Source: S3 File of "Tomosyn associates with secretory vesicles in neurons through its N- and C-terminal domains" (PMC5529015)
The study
The authors film fluorescently tagged tomosyn, a cytosolic SNARE-binding regulator of secretion with no membrane anchor, in living cultured mouse hippocampal neurons, and test how its different domains affect where it is found.

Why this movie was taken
It is one of a set comparing full-length tomosyn-1 with truncated versions. Here the neurons express the "WD40" construct, the N-terminal part of tomosyn-1 without the C-terminal tail and coiled-coil SNARE domain, tagged with EYFP (green). They also express synapsin-mCherry (red), a marker for synaptic vesicles; overlap looks yellow. Both come from lentiviral vectors. The neurons are apparently wild type (the caption does not say), about 14-15 days in culture, grown on glia for imaging. It is a single merged two-colour widefield view. The two colours were taken one after the other, so a moving spot may look slightly offset between them. Stated timing is 60 frames at 1 Hz; the file has 98 frames, about 73 distinct, so frame number may not equal seconds. No clock or scale bar. The caption mentions no stimulation.

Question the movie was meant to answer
How is this tomosyn fragment distributed along neurites relative to synapsin, and how do the green and red signals behave over time?

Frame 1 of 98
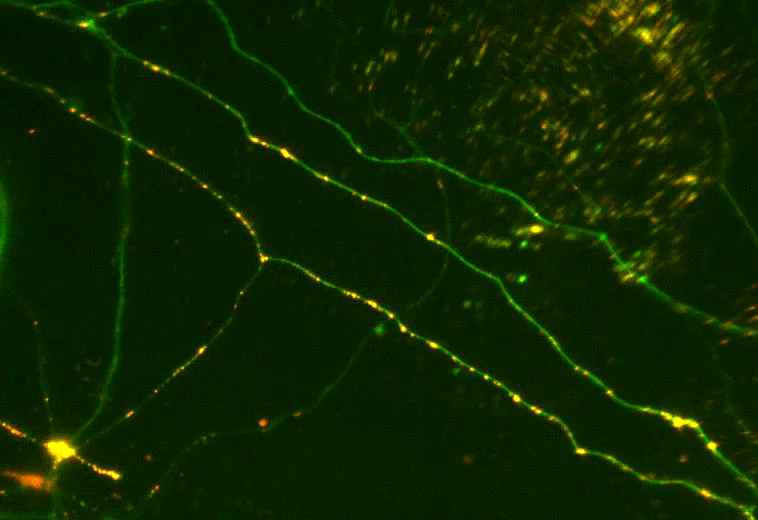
These hippocampal axons store neurotransmitter vesicles in boutons strung along a thin shaft, and the first frame shows the WD40 fragment of tomosyn concentrated at the same sites. Synapsin-mCherry marks the vesicle clusters, since synapsin coats vesicles and helps hold them together. In other work, vesicle packets also leave these clusters and are shared between neighbouring boutons (PMC2908741); newly made transport packets use microtubules, whereas recycling vesicles rely mainly on actin (PMC7578807). Full-length tomosyn restrains secretion through its C-terminal coiled coil, long thought to replace synaptobrevin in SNARE complexes, though later work finds that it binds assembling complexes that already contain synaptobrevin and blocks SNAP-25 (PMC10965968). This fragment lacks that domain, so the movie asks whether the N-terminal WD40 part can still associate with vesicles, and perhaps move with them.

At this moment, two long beaded neurites, probably axons, carry bright spots where EYFP and synapsin overlap, including a cluster at a branch point. EYFP also fills the shaft between spots, suggesting a substantial diffuse cytosolic pool. Another neurite is nearly smooth, with EYFP but little synapsin, so it may be a dendrite or a vesicle-poor axon stretch. Overlap alone cannot prove binding, because a swollen bouton holds more cytosol; spots that travel together would be stronger evidence. The streaky grains away from the neurites, present in both channels, are probably autofluorescent glial organelles. Motion cannot be judged yet.

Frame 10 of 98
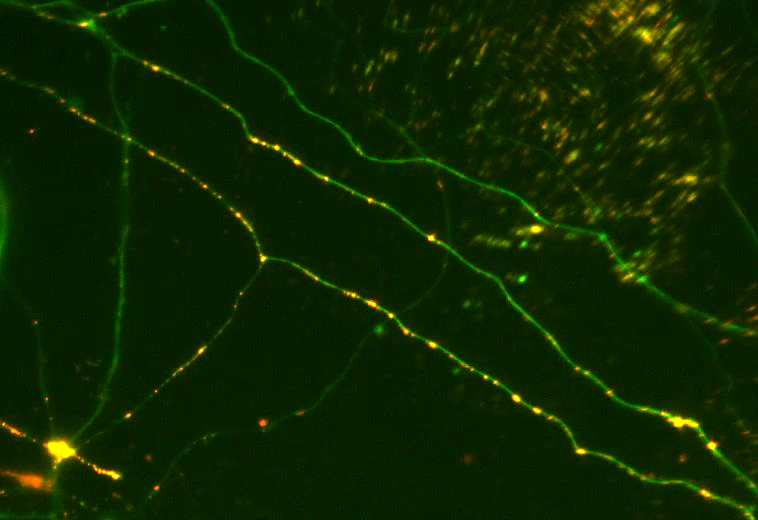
A vesicle cluster on the upper axon is dividing or coming apart, and the WD40 fragment goes with both parts. The bright spot just beyond the axon's bend first elongates, then resolves into two spots that move apart. Each carries synapsin and EYFP. A smaller double-labelled spot farther along the same axon also shifts a short way toward the large bouton cluster. Active transport on microtubules or actin probably carries these packets, though this spot could instead have been two packets that briefly overlapped. Without knowing where the cell body is, I cannot call the movement anterograde or retrograde.

This shared movement favours association of the fragment with vesicles over simple filling of a swelling, but a travelling swelling remains possible. It also suggests, if confirmed, that the missing SNARE domain is not required. Most clusters, including the one at the branch point, stay put, as expected of settled boutons, while EYFP still fills the shaft.

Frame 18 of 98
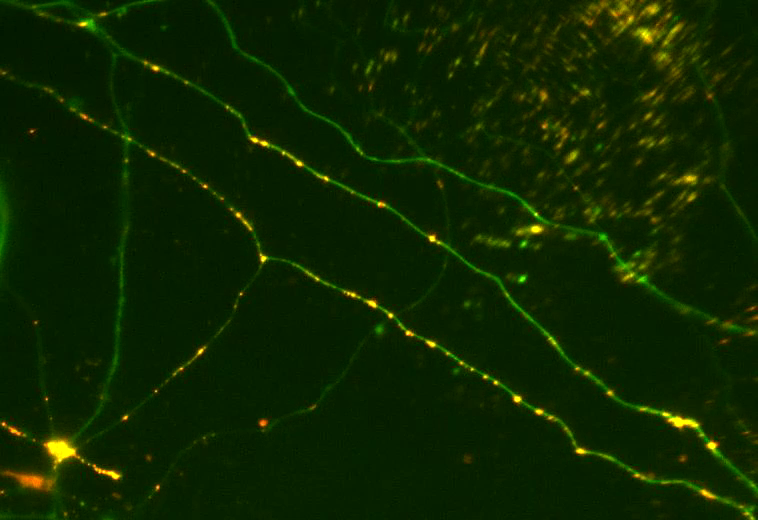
Vesicle packets are now moving in opposite directions along the upper axon, each carrying the WD40 fragment with it. Just beyond the bend, one double-labelled spot, one of the pair that separated, creeps back toward the stationary cluster at the bend and nearly joins it, while its sister on the far side almost stalls. Farther along, another packet advances gradually toward the next stable bouton without reaching it. Opposite movements on one stretch argue against drift of the whole neurite. They fit packets driven independently, by opposing microtubule motors or along actin, or exchange of vesicles between boutons.

EYFP stays with synapsin in both packets, which strengthens the case for comigration without the SNARE domain, although a moving swelling is still not excluded. A small spot on the thin, dim neurite also shifts toward the lower axon.

The large clusters and branch-point bouton hold position, so most vesicles remain anchored while a minority is mobile.

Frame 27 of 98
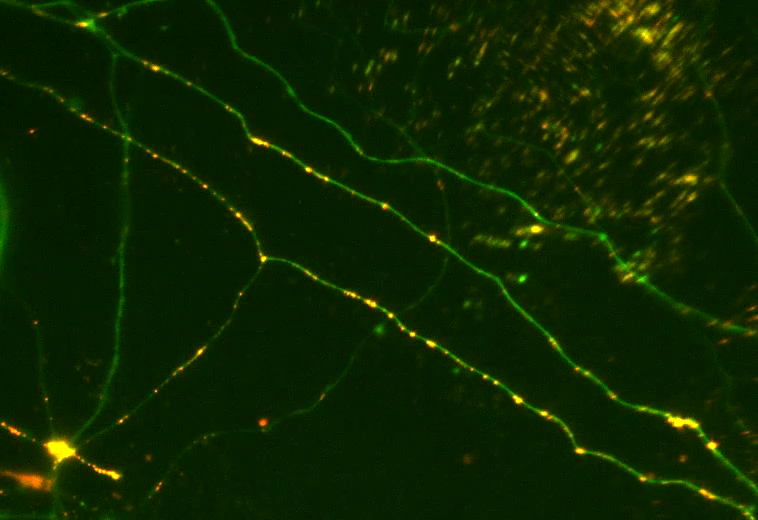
A mobile vesicle packet appears to be rejoining a settled cluster on the upper axon: the spot that had crept back toward the bend can no longer be resolved from the stationary cluster there, and the two now form one elongated patch of synapsin and EYFP. This could be capture into the bouton's vesicle pool, or simply two packets lying closer than the optics can separate. Beyond it, another double-labelled packet first lingers, then creeps away from the bend and closes much of the gap to its neighbour. Such a slow start fits vesicles tethered intermittently between motor-driven runs, though tethering itself is not visible.

On the dim, thin neurite, a small packet keeps advancing steadily toward the lower axon, while a few spots on the lower axon shift only slightly. The WD40 fragment's EYFP stays with synapsin in the brighter moving packets, extending the evidence for comigration. The branch-point bouton and most large clusters remain anchored.

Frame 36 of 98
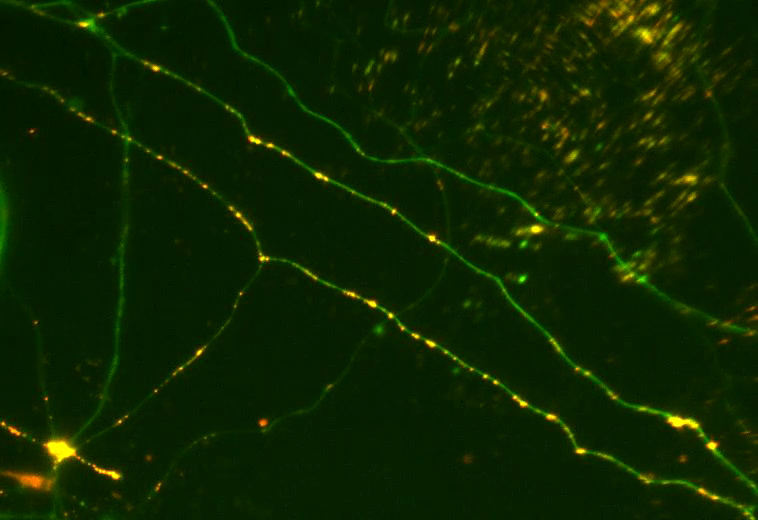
Vesicle packets are still converging on their neighbours along the upper axon, and they carry the WD40 fragment with them. The packet that left the bend's vicinity has crept up to the next double-labelled spot, and the two now look like one elongated cluster. They may be pooling their vesicles, although optical overlap would look the same. Ahead of them, another packet advances slowly and steadily toward the large bouton, which stays still. Meanwhile, the patch at the bend first tightens into one compact spot, then shows two again, the brighter now at the bend itself and on the far side from where the returning packet arrived. That fits a packet moving through the cluster rather than being captured by it. A small bead on the near side edges the other way, toward the large bouton.

On the lower axon, three double-labelled clusters keep creeping away from the branch point while beads beside them hold position, and the outermost runs into its stationary neighbour, so even spots that looked settled may be slow travellers. The dim neurite's packet keeps its course.

EYFP and synapsin remain together in the brighter movers. This supports sustained association without the SNARE domain, but moving swellings filled with cytosol remain possible.

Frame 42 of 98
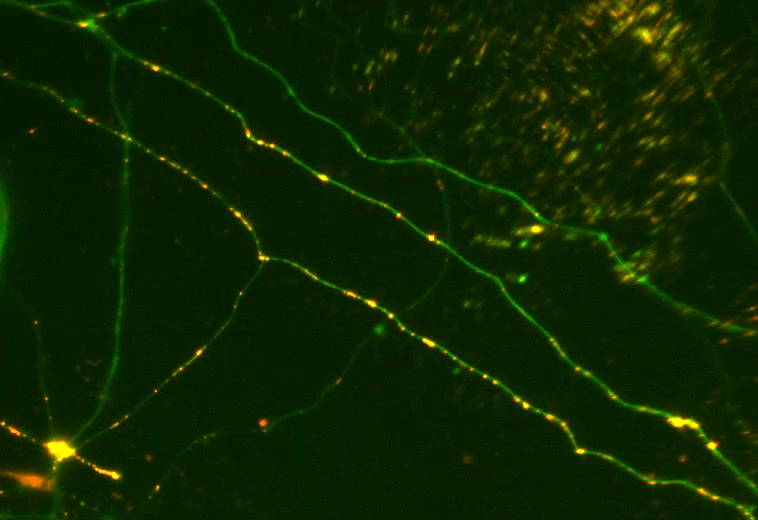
The packet that reached the upper axon's bend is leaving it on the other side, with the WD40 fragment and synapsin still together. The brightest part of the patch slips around the bend at about the pace at which the packet had approached, leaving beads behind. The likeliest reading is one packet passing through with a brief delay, rather than capture into the bend's pool, although some vesicles could have been exchanged while the two overlapped. The beads left behind shift slightly toward the large bouton, so this cluster is not fixed either.

On the lower axon, one of the creeping packets closes on a large cluster that barely moves, until the two form one elongated patch. Vesicles may be joining that pool, though optical overlap remains possible.

The packet heading for the large upper bouton still advances slowly without arriving, and the dim neurite's packet makes one more run toward the lower axon and then halts. The branch-point bouton stays anchored. EYFP still fills the shafts, so a cytosolic pool persists alongside the apparently vesicle-associated fragment.

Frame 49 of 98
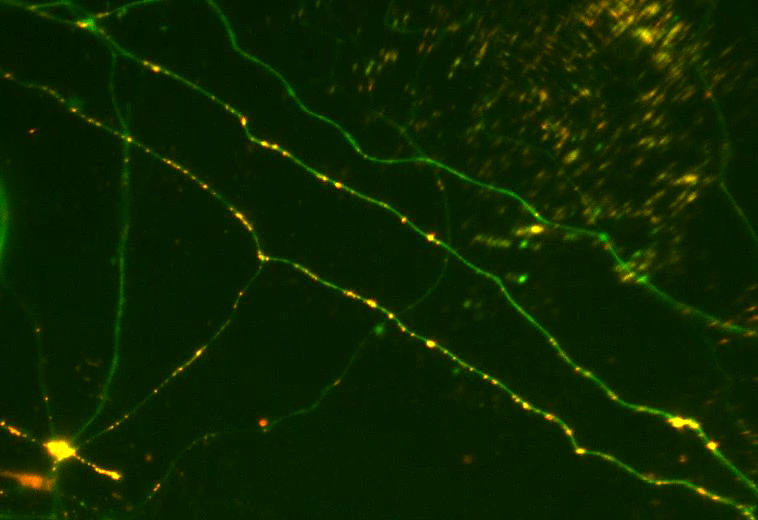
A packet is leaving the cluster midway along the upper axon, and the WD40 fragment goes with both parts. The joint patch stretches along the axon and then separates: the larger double-labelled packet moves off away from the bend, and a smaller spot stays behind. The spot left behind is about as bright in synapsin and EYFP as the resident cluster was before the packet arrived, and the departing packet keeps the same direction. The arrival has therefore probably passed through with little net exchange, so the apparent merger was mostly optical overlap. A small swap of vesicles cannot be excluded. The packet leaves faster than it came, as if a drag or tether had been released, though none is visible.

At the bend, the bright packet keeps retreating in the opposite direction, and farther along, the slow packet edges closer to the large bouton, which stays anchored. The dim neurite's packet has stopped advancing and begun to slip back slightly.

EYFP and synapsin travel in step before and after the encounter, further supporting vesicle association without the SNARE domain.

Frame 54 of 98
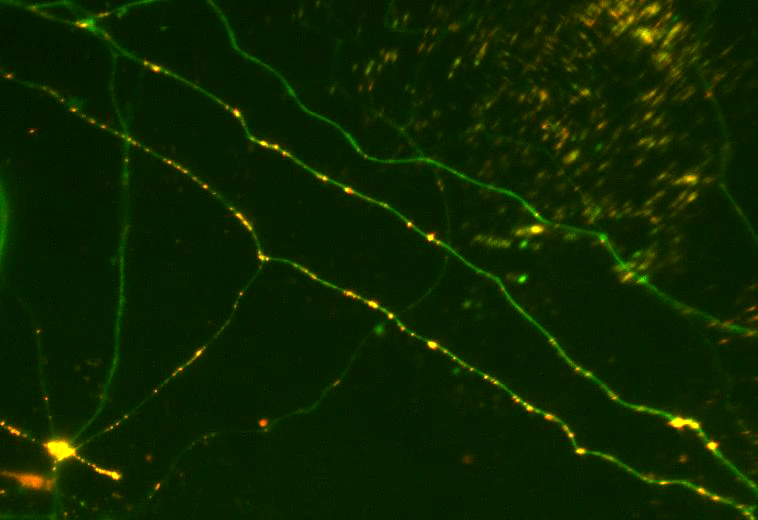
The packet that left the mid-axon cluster is now in sustained transport away from the bend, and the WD40 fragment stays with its synapsin. It widens the gap to the resident spot, which has not moved and is probably anchored. The packet ahead creeps the same way toward the anchored large bouton, but covers only about two-thirds of the distance. Different speeds in the same direction on one shaft argue against bulk flow of cytoplasm. They fit packets driven independently, perhaps with pauses too brief to resolve.

Beyond the bend, the bright packet continues in the opposite direction, moving little at first and then faster, so transport on this axon remains bidirectional. The dim neurite's packet makes no headway and stays slightly behind its farthest point, and on the lower axon the large clusters barely shift.

EYFP follows synapsin through both slow and faster phases, its spot trailing slightly in each direction of travel, as expected for channels recorded in turn. This adds to the case for comigration without the SNARE domain. A cytosol-filled swelling moving with its vesicles is still not excluded.

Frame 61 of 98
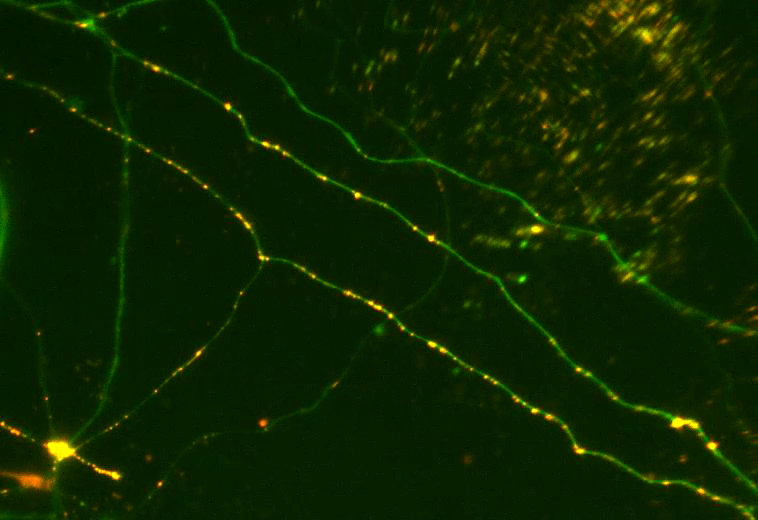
A packet is emerging from the large cluster on the lower axon, and the WD40 fragment leaves with it. The compact cluster stretches along the shaft, becomes two-lobed, then resolves into a larger part that stays and a smaller double-labelled part that edges away from the branch point. A packet had run into this cluster from the branch-point side earlier, and the part that stays is about as bright as before that arrival. So the same packet has probably worked its way through, although resident vesicles could have left in its place. Nearer the branch point, another elongated cluster loosens into a short row of beads, the leading one shifting outward; farther out, a packet reaches the cluster at the sharp bend.

On the upper axon, the bend's packet keeps retreating while the two packets beyond it advance toward the large bouton, the leading one slowing to a halt just short of it. The dim neurite's packet slips back a little further.

EYFP separates with synapsin again, now on a second axon. This makes comigration without the SNARE domain look general here, though cytosol trapped in swellings is still possible.

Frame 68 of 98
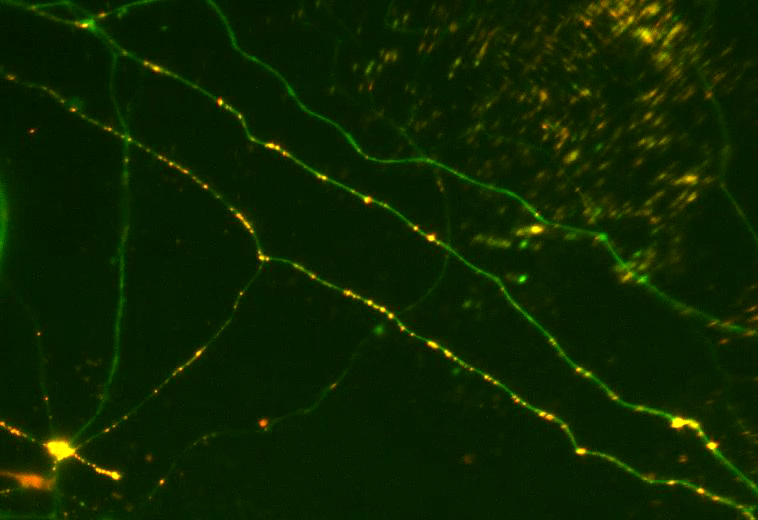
Packets on the lower axon are both leaving and meeting clusters, and the WD40 fragment moves with them in each case. The packet that emerged from the large cluster draws steadily away from the branch point while that cluster stays put. Farther out, a bright packet that has been creeping outward closes on a nearly stationary neighbour until they form one elongated, double-labelled patch. Vesicles may be joining that pool, though earlier apparent mergers came apart again. Nearer the branch point, the loosened cluster is now a clear row of beads, still labelled for both proteins, and its leading bead moves outward.

On the upper axon, the bend's packet continues retreating and the mid-axon packet moves the opposite way. The packet ahead of it has stopped just short of the large bouton, so motility is intermittent and probably set packet by packet through drive and tethering, neither of which is visible. EYFP still accompanies synapsin in moving and stalled packets, consistent with association without the SNARE domain, while shaft EYFP persists.

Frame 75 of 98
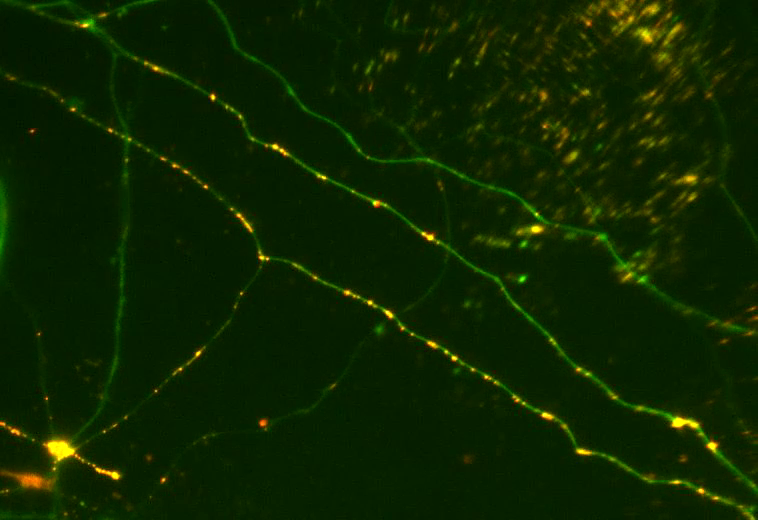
The large bouton on the upper axon is now receiving the packet that had halted just short of it, and the WD40 fragment arrives with the synapsin. The halt was a pause: the packet starts slowly, then closes the gap until both form one elongated patch. Vesicles may be entering the bouton's pool, but earlier apparent mergers came apart, so capture is unproven.

Behind it, the mid-axon packet keeps coming, while the packet beyond the bend keeps retreating, more slowly. The beads beside the bend also creep toward the bouton.

On the lower axon, the bead that came loose from the row near the branch point runs into its next neighbour outward, and together they make a brighter double-labelled spot, while the rest of the row is left dimmer. This is transfer of a packet from one cluster to the next rather than regrouping of the row. The packet that left the large cluster continues outward, and the patch farther out stays joined. At the sharp bend, the cluster that a packet reached earlier stretches on its outward side. EYFP still follows synapsin throughout.

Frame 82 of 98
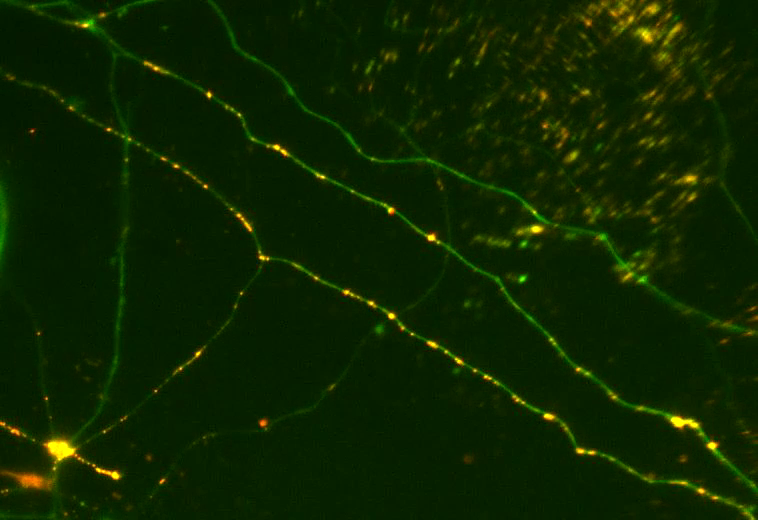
The large upper bouton is holding on to the packet that reached it: their elongated patch has tightened into one compact spot carrying both synapsin and the WD40 fragment, and nothing has come out on the far side. That fits vesicles entering the bouton's pool, though closer optical overlap would look the same. Behind it, the mid-axon packet keeps advancing toward the bouton without a clear pause, while the packet beyond the bend slows further as it edges the opposite way. Transport therefore remains bidirectional, packet by packet.

On the lower axon, the joined spot nearest the branch point and the patch farther out become more compact. Between them, the packet that left the large cluster shifts outward and closes on its next neighbour. At the sharp bend, the cluster resolves into a large part that stays and a small double-labelled part that moves outward, on the opposite side from where a packet had arrived, so this too looks like passage through a cluster. Apparent joining and separation thus continue side by side.

EYFP stays with synapsin through both, consistent with vesicle association without the SNARE domain, though a cytosol-filled moving swelling is still possible.

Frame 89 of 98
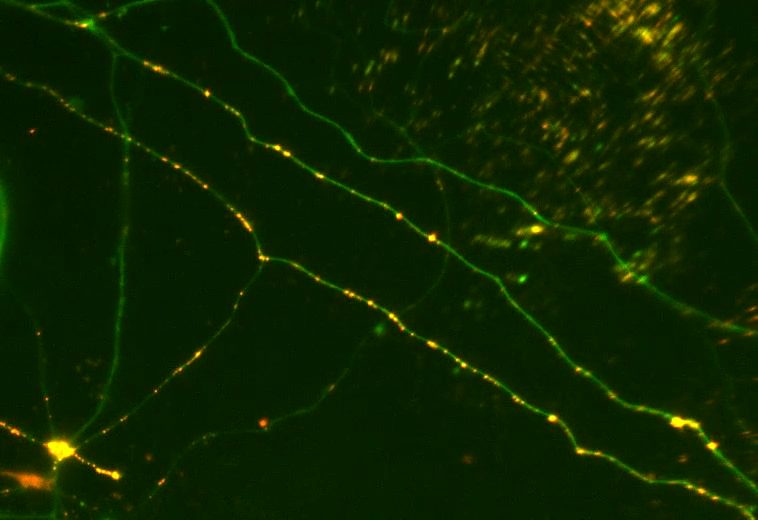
The packet that had been retreating past the upper axon's bend comes to rest, with the WD40 fragment and synapsin still together. Beside the bend, a slow bead that had run up against its neighbours draws ahead toward the large bouton, so the elongated patch there resolves into two double-labelled spots. Since this bead has been creeping the same way for some time, it is probably moving past its neighbours rather than being torn from a cluster. Ahead of them, the mid-axon packet hesitates, then resumes its approach in small steps, still short of the bouton. That fits brief tethering between runs. The bouton itself stays compact and in place, consistent with retention of the packet that reached it earlier.

On the lower axon, the patch before the sharp bend creeps outward as one body and becomes rounder, so its two parts now behave as a single packet. The smaller packet behind it also shifts outward. Nearer the branch point, the joined spot stretches on its outward side, as if the arriving bead were coming out again. EYFP continues to accompany synapsin in these clusters, but also remains in the shafts, so vesicle-associated and cytosolic pools probably coexist.

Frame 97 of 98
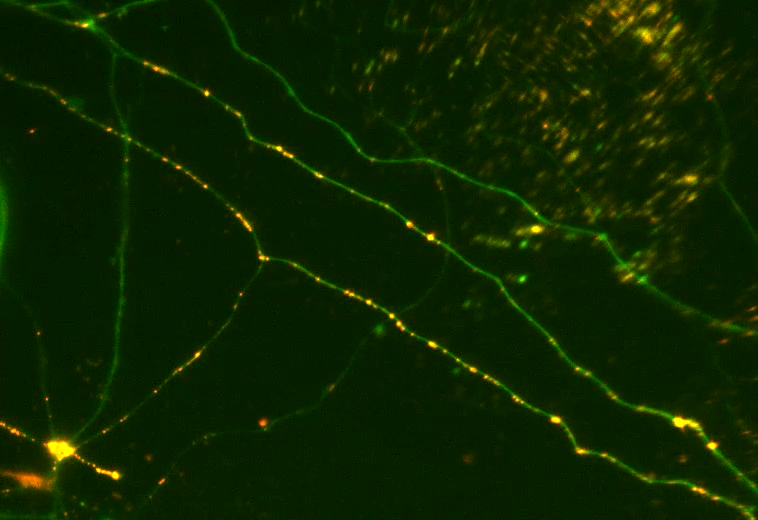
The mid-axon packet on the upper axon is still on its way to the large bouton, and the WD40 fragment travels with its synapsin. It creeps at first, then speeds up and closes about a third of the remaining distance without arriving. This fits renewed transport after weak tethering. Its synapsin and EYFP look slightly offset, as expected for a moving spot imaged sequentially. The bouton stays compact, still apparently retaining its earlier arrival, and the packet beyond the bend stays at rest.

On the lower axon, a double-labelled packet moves outward with the same slow-then-faster pattern, while the large cluster behind it holds still. Nearer the branch point, a bead comes out of the joined spot on its outward side and reaches the next bead, leaving the spot about as bright as before the encounter. It too has probably passed through. The rounded patch before the sharp bend keeps creeping outward undivided, so that merger has lasted.

By the end, vesicle packets have travelled repeatedly past and through more stable clusters, with EYFP accompanying synapsin through movement, pauses and encounters. Vesicle association without the SNARE domain is therefore likely, alongside a cytosolic pool in the shafts. Moving cytosol-filled swellings remain possible, and a freely diffusing EYFP control would help separate the two.

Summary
Synaptic vesicles collect in axonal boutons, and small packets move between them along the shaft. Synapsin marks these vesicles, and WD40-EYFP follows them. Times are file frames; the 98 frames hold only 60 distinct images, so at the stated 1 Hz the movie spans about a minute. By frame 10 a bright spot beyond the upper axon's bend resolved into two packets that moved in opposite directions. One reached the bend's cluster (27–34), emerged on the other side (36–42) and came to rest at about frame 85. Its sister overlapped a mid-axon cluster (36–44), left it (46–49) and was nearing the large bouton at frame 97. A third packet paused short of that bouton (about 58–70), joined it by 80 and did not reappear. On the lower axon, packets met clusters and left on the far side (42–61, 61–82, 75–94), but one merger, from about frame 70, lasted to the end. The branch-point bouton stayed put. Runs, pauses and opposite directions probably reflect transport competing with tethers; neither is visible, and other work implicates both microtubules and actin (PMC7578807).

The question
The movie answers this partly. The WD40 fragment is enriched at most synapsin spots but also fills the shafts, including a neurite with little synapsin (frame 1). This distribution persists through frame 97. Its spots move, pause and separate together with synapsin, most clearly in the upper-axon packets (1–97) and the lower-axon packet that emerges at 54–61. In moving spots synapsin lies slightly ahead of EYFP whichever way they travel, and the offset vanishes at rest, so it comes from sequential imaging. This supports vesicle association without the C-terminal SNARE domain, alongside a cytosolic pool, and agrees with later work in which a WD40-only tomosyn still reached synapses but did not restore function (PMC10965968). It cannot prove binding. In the companion movie of the SNARE domain alone, moving synapsin packets also carry EYFP, usually with less excess over the shaft (about 0.1–0.5 times the shaft signal in four of five neurites, against 1.5–2 times here). Expression and display are not matched and the brightest spots are saturated, so the strength of association cannot be ranked. Moving swellings filled with cytosol, or some bleed-through, remain possible without a free-EYFP control.

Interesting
First, most apparent mergers look like packets passing through clusters. The mid-axon cluster, the large lower-axon cluster and the spot nearer the branch point each returned to about their earlier brightness once a packet had left. Little net exchange is implied, but equal swapping would look the same. My confidence is moderate; photoswitching one packet would test it. The large upper bouton and the lasting lower-axon merger are the better candidates for capture.

Second, travel is biased. Packets on the lower axon mostly move toward the branch point on one side and away from it along both other branches, and most upper-axon packets move the same way as these; the retreating packet is the main exception. This would be anterograde if the converging stretch is the parent axon. My confidence is moderate for the bias and low for the polarity; marking the axon initial segment would settle it.

Third, the dim neurite's packet advances to frame 41, then slips back about a sixth of that distance by frame 97. It may change drive or be pulled back by a tether. My confidence is high for the reversal and low for its cause; dynein, kinesin or actin inhibition could separate these. The round, stationary synapsin-rich spot nearby lies beside this neurite's shaft, so it is probably debris rather than a vesicle cluster lacking the fragment.

